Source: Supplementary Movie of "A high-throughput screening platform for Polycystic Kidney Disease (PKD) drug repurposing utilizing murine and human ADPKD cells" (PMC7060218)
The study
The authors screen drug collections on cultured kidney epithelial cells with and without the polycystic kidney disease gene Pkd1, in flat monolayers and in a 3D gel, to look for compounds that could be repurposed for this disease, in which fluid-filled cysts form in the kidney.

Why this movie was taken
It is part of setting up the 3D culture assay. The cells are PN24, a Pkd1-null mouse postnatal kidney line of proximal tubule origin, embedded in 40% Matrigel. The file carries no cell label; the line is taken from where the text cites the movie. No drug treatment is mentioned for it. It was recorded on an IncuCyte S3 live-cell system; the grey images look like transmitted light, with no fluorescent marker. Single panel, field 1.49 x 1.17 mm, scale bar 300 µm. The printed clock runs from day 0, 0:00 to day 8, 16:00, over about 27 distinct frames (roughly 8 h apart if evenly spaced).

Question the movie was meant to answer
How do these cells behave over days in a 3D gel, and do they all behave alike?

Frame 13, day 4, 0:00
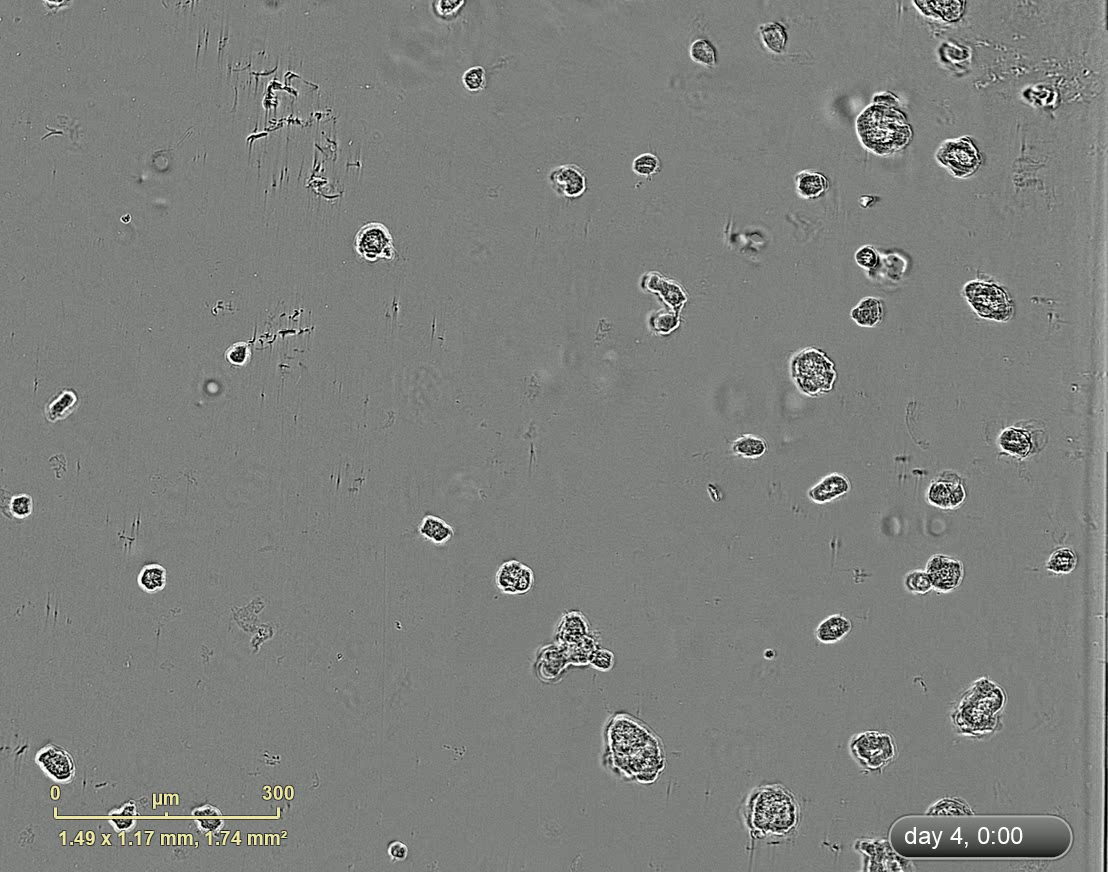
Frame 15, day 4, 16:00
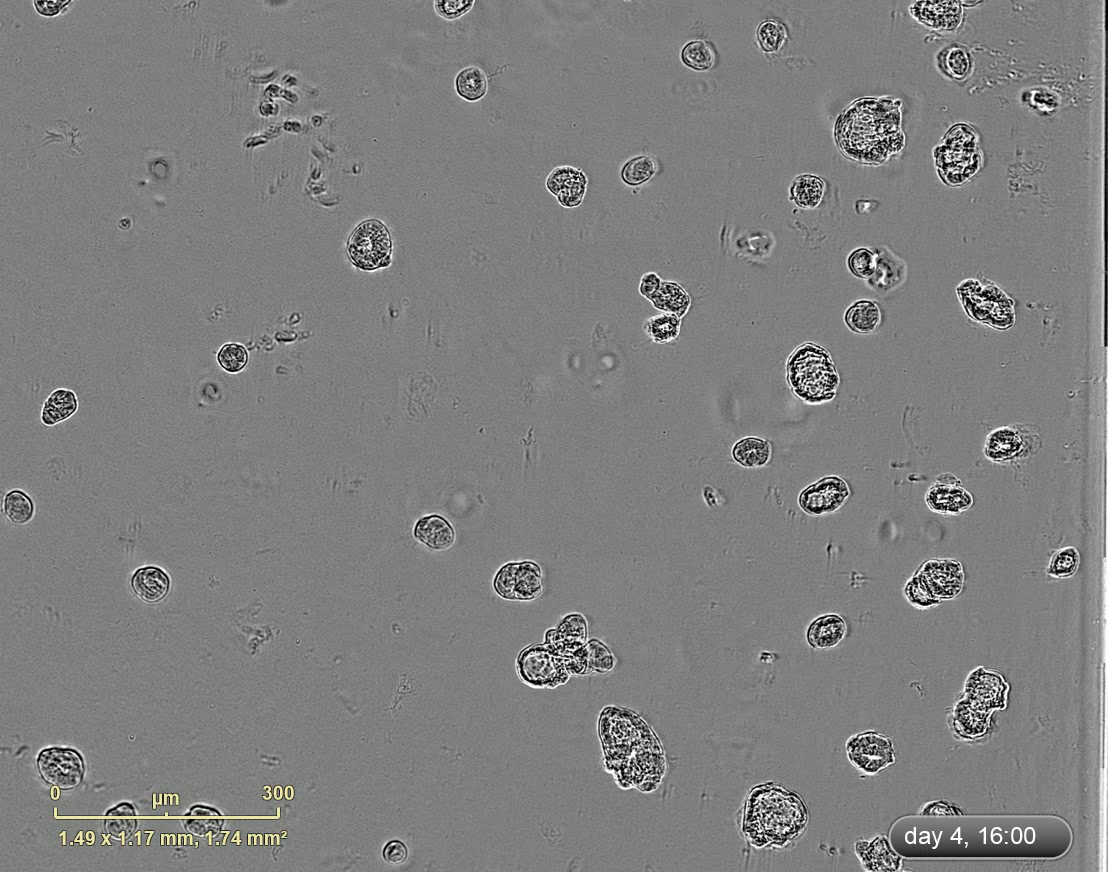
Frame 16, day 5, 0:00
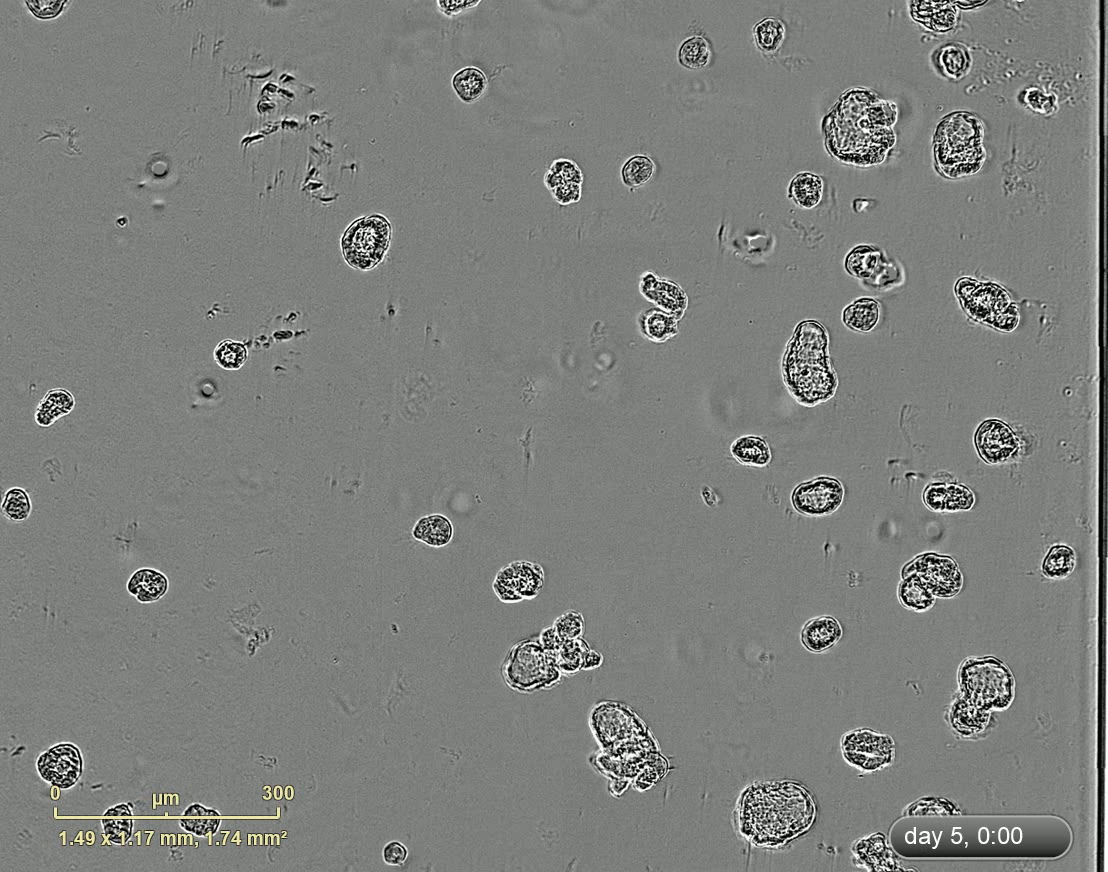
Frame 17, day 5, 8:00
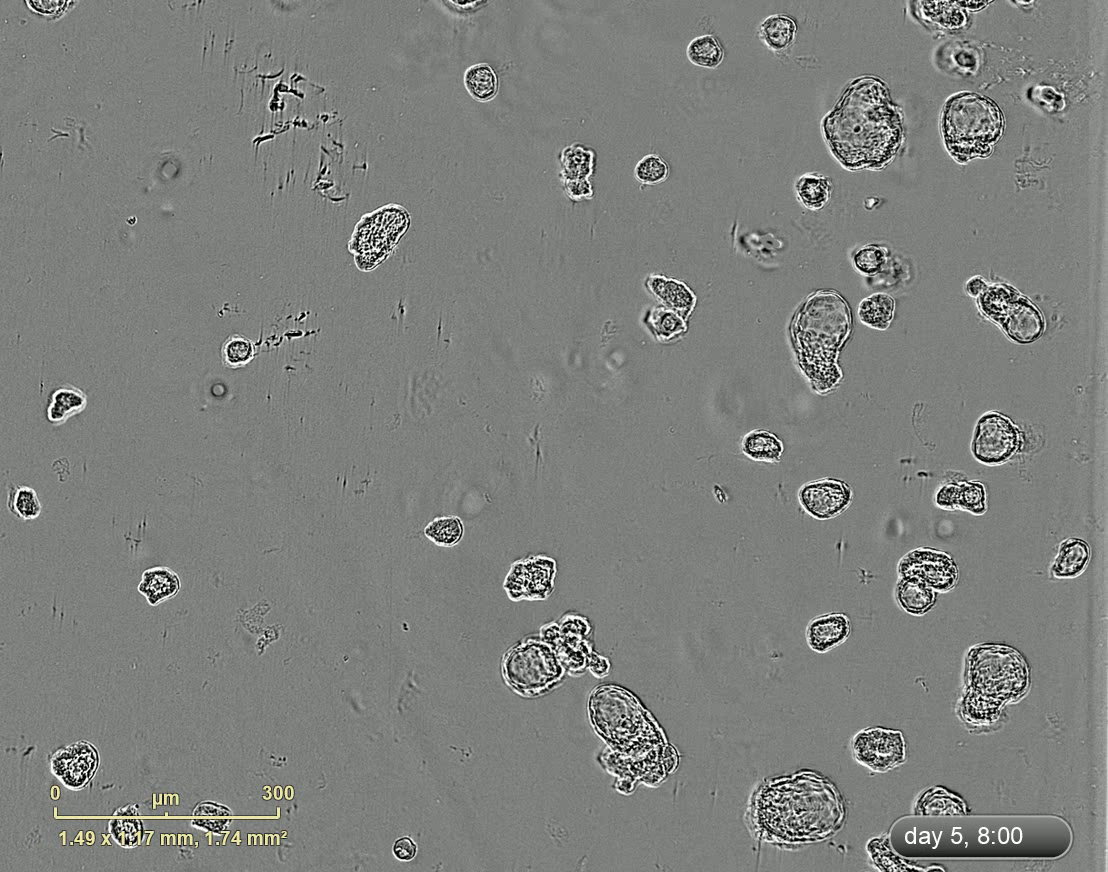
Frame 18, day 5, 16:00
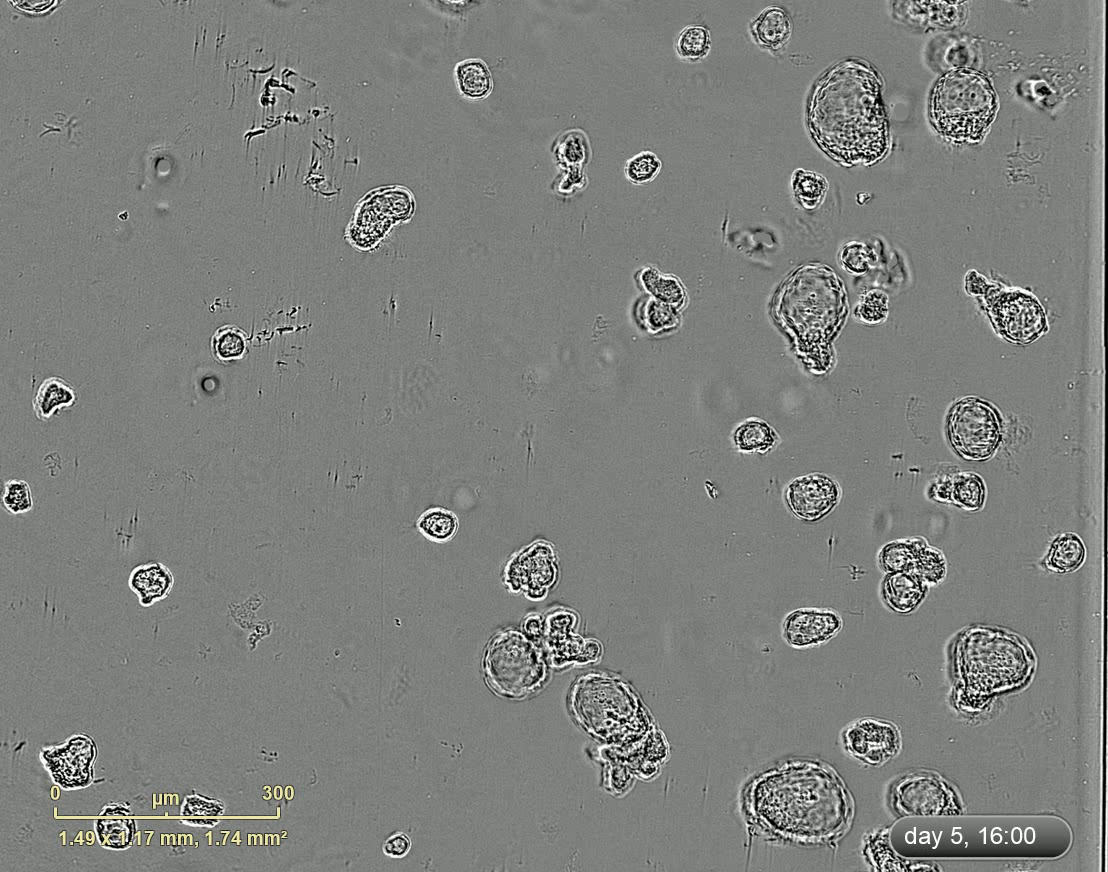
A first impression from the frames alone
The founder with the earliest slit-like candidate lumen never inflates. Seen: this spheroid shows a pale slit from frame 11 and keeps it in most frames to 16, yet it stays near 70-80 µm and granular to the end. Neighbours whose pale centres appeared later more than double its width. Inference: opening a lumen and inflating it may be separate steps, the second needing tight sealing, apical secretion or a yielding wall. It also comes to lie against the two largest cysts, so compression or competition for matrix space is possible. The slit could instead be a fold or a refraction line, in which case the early lumen reading is wrong.

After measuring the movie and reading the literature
A slit-bearing kidney spheroid that failed to inflate
One clump of mouse kidney cells (1 of 33 followed) kept a bright central slit for about three days but never swelled, yet across the field such marks did not clearly predict which clumps would swell, and whether the slit is a true cavity is unknown.

The decisive tests, an apical marker in 3D and a forskolin response, cannot be done on this movie. The one population test I could run did not support the idea that a slit foretells a cyst: 14 of 20 spheroids with repeated slit marks became hollow, against 8 of 13 without. The detector also fires on texture, so this weakens the idea rather than refuting it.

In a 3D gel, cystic kidney cells make solid balls and some then fill with fluid. The first reader picked one ball said to open a slit before all others and never fill. The slit and the failure to fill are there; the 'first' is not.

The ball shows a bright central streak from day 3 8:00 to day 6 0:00 (frames 11-19), glimpsed again at 22 and 25. An automatic mark found it in 8 of 9 frames, the most of 33 tracked bodies. It grew from 62 to 81 µm by frame 20 and measured 75-84 µm by hand afterwards. Its growth ratio, 1.31, was about joint third lowest of the 33, so it is slow but not alone. Its core never smoothed, while the same index fell to about half in three visible cysts; that index does make errors (tracks 22 and 34).

Comparable marks or pale centres appear in tracks 33, 12 and 42 by frames 10-12. Viewed frame by frame, the slits in tracks 29, 30 and 31 widen into smooth pale centres. That is why a cavity remains plausible.

The ball may not have one founder. Between frames 4 and 7 a round cluster and a protrusive neighbour meet and share one outline, and a bright mark lies between two lobes at frames 7-8. The streak could be a seam. It could also be a lumen started at contact, as in other epithelia.

Crowding did not start the slow growth: the nearest large body was about 75 µm away until frame 15, when growth was already second lowest of the hand-picked set. It may have contributed from about frame 17, as the gap closed and growth stopped.

The paper already reports swelling and non-swelling bodies and cites this movie. Its 3D figures and supplements, now all opened, follow no single spheroid. Separable forming and filling of a lumen is established in Caco-2 cysts. What remains new is a single unmarked example.

My judgement: an unfilled lumen and a seam, fold or optical line are about equally likely (45% each). The cause is untested.

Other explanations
1. Merger seam, fold or optical line (about 45%). For: two bodies meet at f4-f7 and a bright mark lies between two lobes at f7-8; at f25 the streak borders a lower lobe; early interiors show a vertical-gradient bias (1.09-1.50 in f5-f10) and the target's mark is near-horizontal in 7 of 8 frames. Against: bias is weaker in f11-19 (1.06-1.20), and marks elsewhere are mixed (26 of 79 near-horizontal, 22 near-vertical). The meeting could be overlap in depth rather than true fusion.
2. Crowding by the two large cysts as main cause (about 10%). For: contact from about f21, when growth had stopped; the gap narrowed during f16-20, and growth slowed most in f17-20 (x1.04), so a late contribution is open. Against: gap to the nearest body over 70 µm was about 75 µm through f15, 58 at f16, 35 at f17, 17 at f18 (the 1.4 µm value at f19-20 is a mask effect, since a gap is visible at f20), while growth f11-17 was already low (x1.25, third lowest of 19 hand-picked). At f11-15 it was second lowest (x1.14). Isolated left-edge bodies 28 and 34 also stay small (83 and 71 µm at f27).
3. Size misread from focus (under 5%): outline sharp in most frames.

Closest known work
Nearest: PMC9534488 (opened at passages). Caco-2 cysts lacking PHLPP1 have a lumen expansion defect, restored by a PKA-activating cAMP analogue. Same: forming and filling a lumen are separable. Differs: gut cells, a perturbation, markers.
PMC8460836 (passages): small MDCK lumens are irregular and become rounder past a size; claudin-deficient cells still form lumens. Differs: marked MDCK; no stalled case in the passages read.
PMC12238380 (passages): lumens nucleate after division or on cell contact; 16-cell MDCK starts take 8 days to reach one lumen. Relevant to a merged cluster; differs in cells and microwells.
PMC8188354 (passages): deformation of closely spaced Pkd1-null tubes; different geometry.
Left as new: one unmarked PN24 spheroid with a long-lived slit and no inflation. Searches showed no live slit-to-cyst tracking in PN24, from short result lists only.

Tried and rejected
Automatic slit marks also fire on coarse texture, overlaps and cyst walls, so the 14/20 against 8/13 result weakens the slit-predicts-cyst idea without disproving it. Hand-picked growth ranking was replaced by the rule-based 33. Track 34 was checked as a second stalled case: no persistent slit, and a late pale centre at f23-26, so not counted. Crowding as the initial cause was rejected on timing, not as a late contributor. Tracking of the target breaks after f20; later sizes are hand boxes. Frame 28 is virtually identical to 27 and was not used.

